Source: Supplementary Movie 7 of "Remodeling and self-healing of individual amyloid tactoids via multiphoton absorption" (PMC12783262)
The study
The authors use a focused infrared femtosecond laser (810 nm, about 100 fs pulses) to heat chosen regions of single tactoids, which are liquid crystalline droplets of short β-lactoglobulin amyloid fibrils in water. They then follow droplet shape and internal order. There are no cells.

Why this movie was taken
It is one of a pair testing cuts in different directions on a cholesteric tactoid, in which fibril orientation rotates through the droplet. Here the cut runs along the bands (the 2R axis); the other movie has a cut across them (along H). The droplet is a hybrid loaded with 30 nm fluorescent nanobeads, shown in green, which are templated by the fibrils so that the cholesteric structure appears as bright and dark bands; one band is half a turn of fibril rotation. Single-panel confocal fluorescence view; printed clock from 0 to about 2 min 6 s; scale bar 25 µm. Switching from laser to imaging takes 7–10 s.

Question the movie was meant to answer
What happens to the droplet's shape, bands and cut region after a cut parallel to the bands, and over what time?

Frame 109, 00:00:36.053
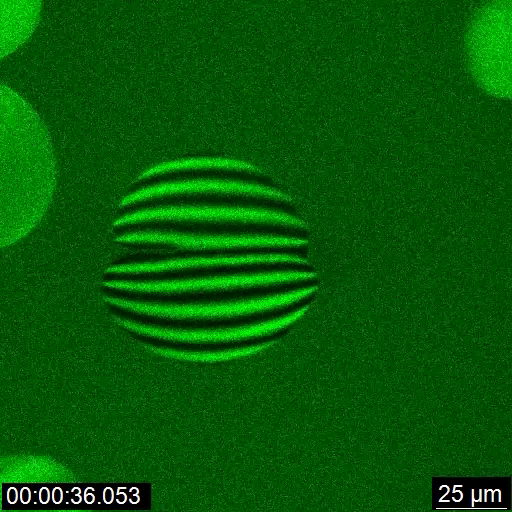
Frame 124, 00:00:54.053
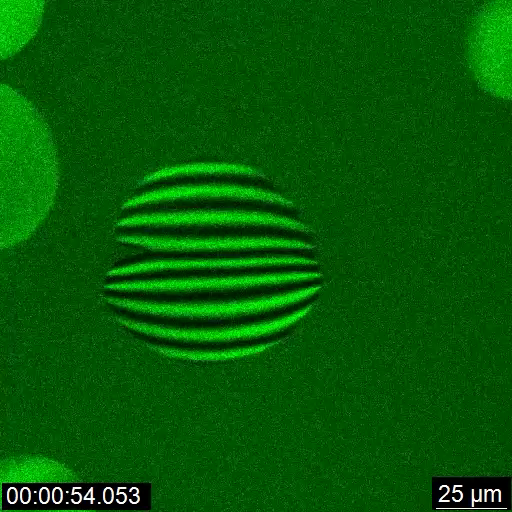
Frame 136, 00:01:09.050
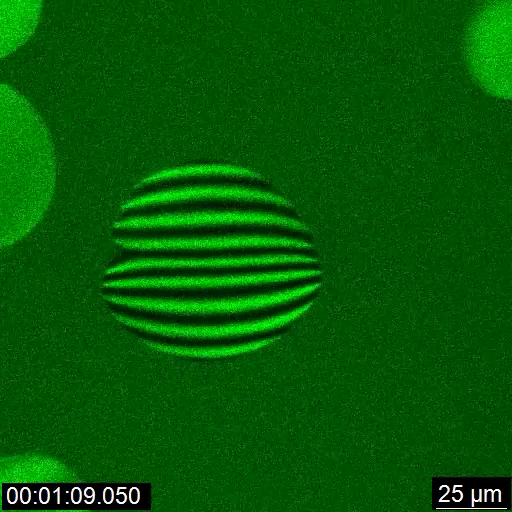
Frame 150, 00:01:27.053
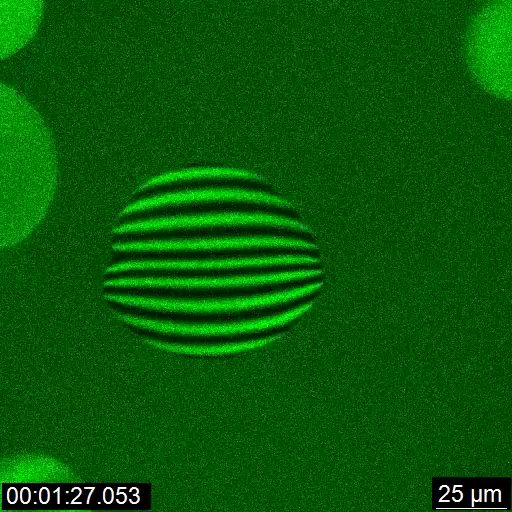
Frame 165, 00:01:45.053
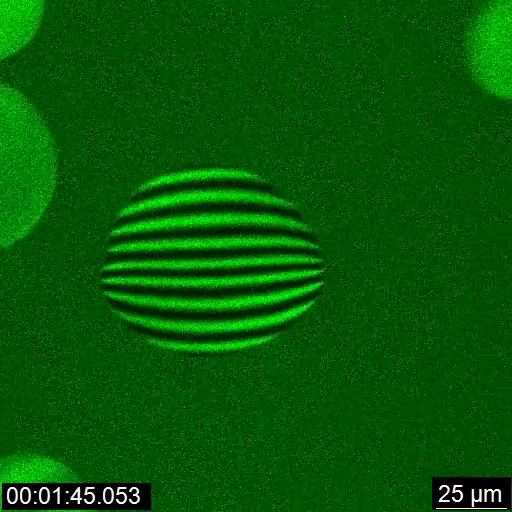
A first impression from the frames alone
Flattening starts late and in sequence: the upper end sinks first, the lower end follows, and the droplet becomes less round as it heals. Seen: the droplet's height along the helix axis hardly changes for about the first 36 s, while the slit is already zipping. It then falls steadily until about 1 min 45 s and levels off. The upper end begins to move toward the cut between about 36 and 54 s; the lower end hardly moves until about 1 min and then rises. Width grows by only 1-2 µm, so height/width falls from roughly 0.95 to 0.83. Known: simple capillary relaxation reduces surface area, and tactoids may rest at non-spherical shapes because of elasticity and anchoring. Inference: a delayed start that follows the rejoining of layers suggests flattening needs continuous layers to carry stress, rather than being a direct after-effect of heating or a steady drift. The early sinking of the upper piece may be gap collapse, with true flattening only afterwards. Rotation or tilt out of the section is the main alternative.

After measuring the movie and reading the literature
Cut droplet holds its height, then flattens
After a laser cut along its bands, one liquid-crystal droplet kept its height for about 30 seconds, because its bands changed thickness as the slit closed, and then flattened back towards its original oblate shape, a rise and fall in height that the authors already plot.

The main inference, that flattening needs continuous layers, is not established. It would need a z-stack, another cut along the bands, or a cut droplet that never rejoins, and none is available. The one feasible test went against it: height starts to fall at 21-30 s in 12 of 12 column windows, although the slit closes locally anywhere from 3 to 51 s.

The late flattening itself is real in this one droplet. Height along the helix axis stays at 71.3 ± 0.13 µm until 27 s, falls at about 0.11 µm/s, slows after 105 s and ends near 62.7 µm. A straight line or an undelayed exponential fits more than three times worse than a delayed one. Width grows by 1.6 µm and revolved volume changes by 4%.

The 'upper end first' order is weaker. Neighbours drift slowly down and jump up by about a pixel near 57-60 s, when the lower end seems to start. Corrected, the top starts at 24 s and the bottom at 36 s; measured from the slit, both start together and move at equal rates.

The flat period is not inactivity. At the middle the slit spacing drops by over 3 µm in 36 s while the stacks above and below stretch by 1.7 and 1.4 µm. Both stacks stretch clearly in 9 of 12 windows, peaking 6-21 s after local closure. In the other 3, on the still-open left, stacks thin while the slit opens; including them removes the correlation between stretch time and closure time. Either way height barely changes. Later both stacks thin, giving about two thirds of the final loss in band-to-band height. Such unequal changes argue against simple tilt. Whether the cause is load passed between layers, a fluid bridge or recovery from heating is untested.

In 3 of 3 other movies, all cut across the bands, the length normal to the cut also rises, crests (about 230 s in Movie 8, 170 s in Movie 6, 80 s in Movie 5) and falls.

The source paper already has the core. It says height increases temporarily after this cut, and Supplementary Fig. 20b plots it rising from about 63 µm before the cut to about 74 and falling to 67. 'Less round' is return towards the oblate shape. Wider bands in cut pieces are also reported (Fig. 2k,l). Uncut tactoids relax exponentially (PMC9120485).

What is left is the timing, the corrected poles and the trade between slit and bands, in one droplet and one plane.

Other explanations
1. Tilt or focus change as main cause (about 10%). Against: a rigid tilt scales all spacings alike, but over 36 s the mid-column slit shrank by a third while stacks grew 4-6%; revolved volume changed 4%. For: single plane, no z-stack; a small share is possible.
2. Drift (under 5% for the flattening; about 90% as part of the apparent top-then-bottom order). H is a difference and immune; pole positions are not. Correction cuts the lag from 27 s to 12-18 s.
3. Recovery after heating, unrelated to rejoining (about 25% as a contributor). For: laser-broadened pitch shrinks with the laser off, and stacks in the 3 left windows thin from the start. Against: in 9 of 12 windows stacks first widen in step with local zipping.
4. Gap collapse alone (under 5%). The slit accounts for about 3.0 of the 8.4 µm loss in band-to-band height; thinner bands give the rest.
5. Relaxation by surface tension and elasticity once a bridge joins the halves, without need of continuous layers (about 40%). It fits the common onset in 12 of 12 windows.
6. Simple continuous exponential relaxation from the start of the movie: rejected.

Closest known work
Nearest: PMC12783262 (source, opened). Same droplet and same H crest in Supplementary Fig. 20b. Left as new: 3 s timing, drift-corrected poles, and the trade-off between slit and band stacks.
PMC9120485 (opened, passages): flow-stretched amyloid and cellulose tactoids of all classes relax by a single exponential; here about 30 s of constant height comes first, but the droplet is rejoining, not only relaxing.
PMC4857480 (opened, passages): cellulose tactoids fuse, bands bend, elongate or dislocate, and fused droplets become regular ellipsoids; no timed pole or band tracking in the passages read.
PMC7591495 (abstract only): flow deformation of amyloid tactoids. PMC7493995 (abstract only): relaxation of unwound cholesterics in capillaries.

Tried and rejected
Mask-based poles were too noisy, so half-maximum edges and band peaks were used. The first neighbour tracker was replaced by one tested on synthetic shifts. Local rejoining as trigger: tested by column, rejected. Linear and undelayed exponential falls: rejected. Strict outward spread of stretch, band by band: upper spacings at mid-column peak at 30, 42 and 63 s going outward, but the lower ones at 36, 57 and 36 s, and other columns vary, so not claimed. Movie 5: the first mask failed and was replaced by row contrast (its upper edge sits at the search limit for 43-103 s, so the crest height is a lower bound). Searches on coalescence, layered droplets and laser cutting found no closer case.

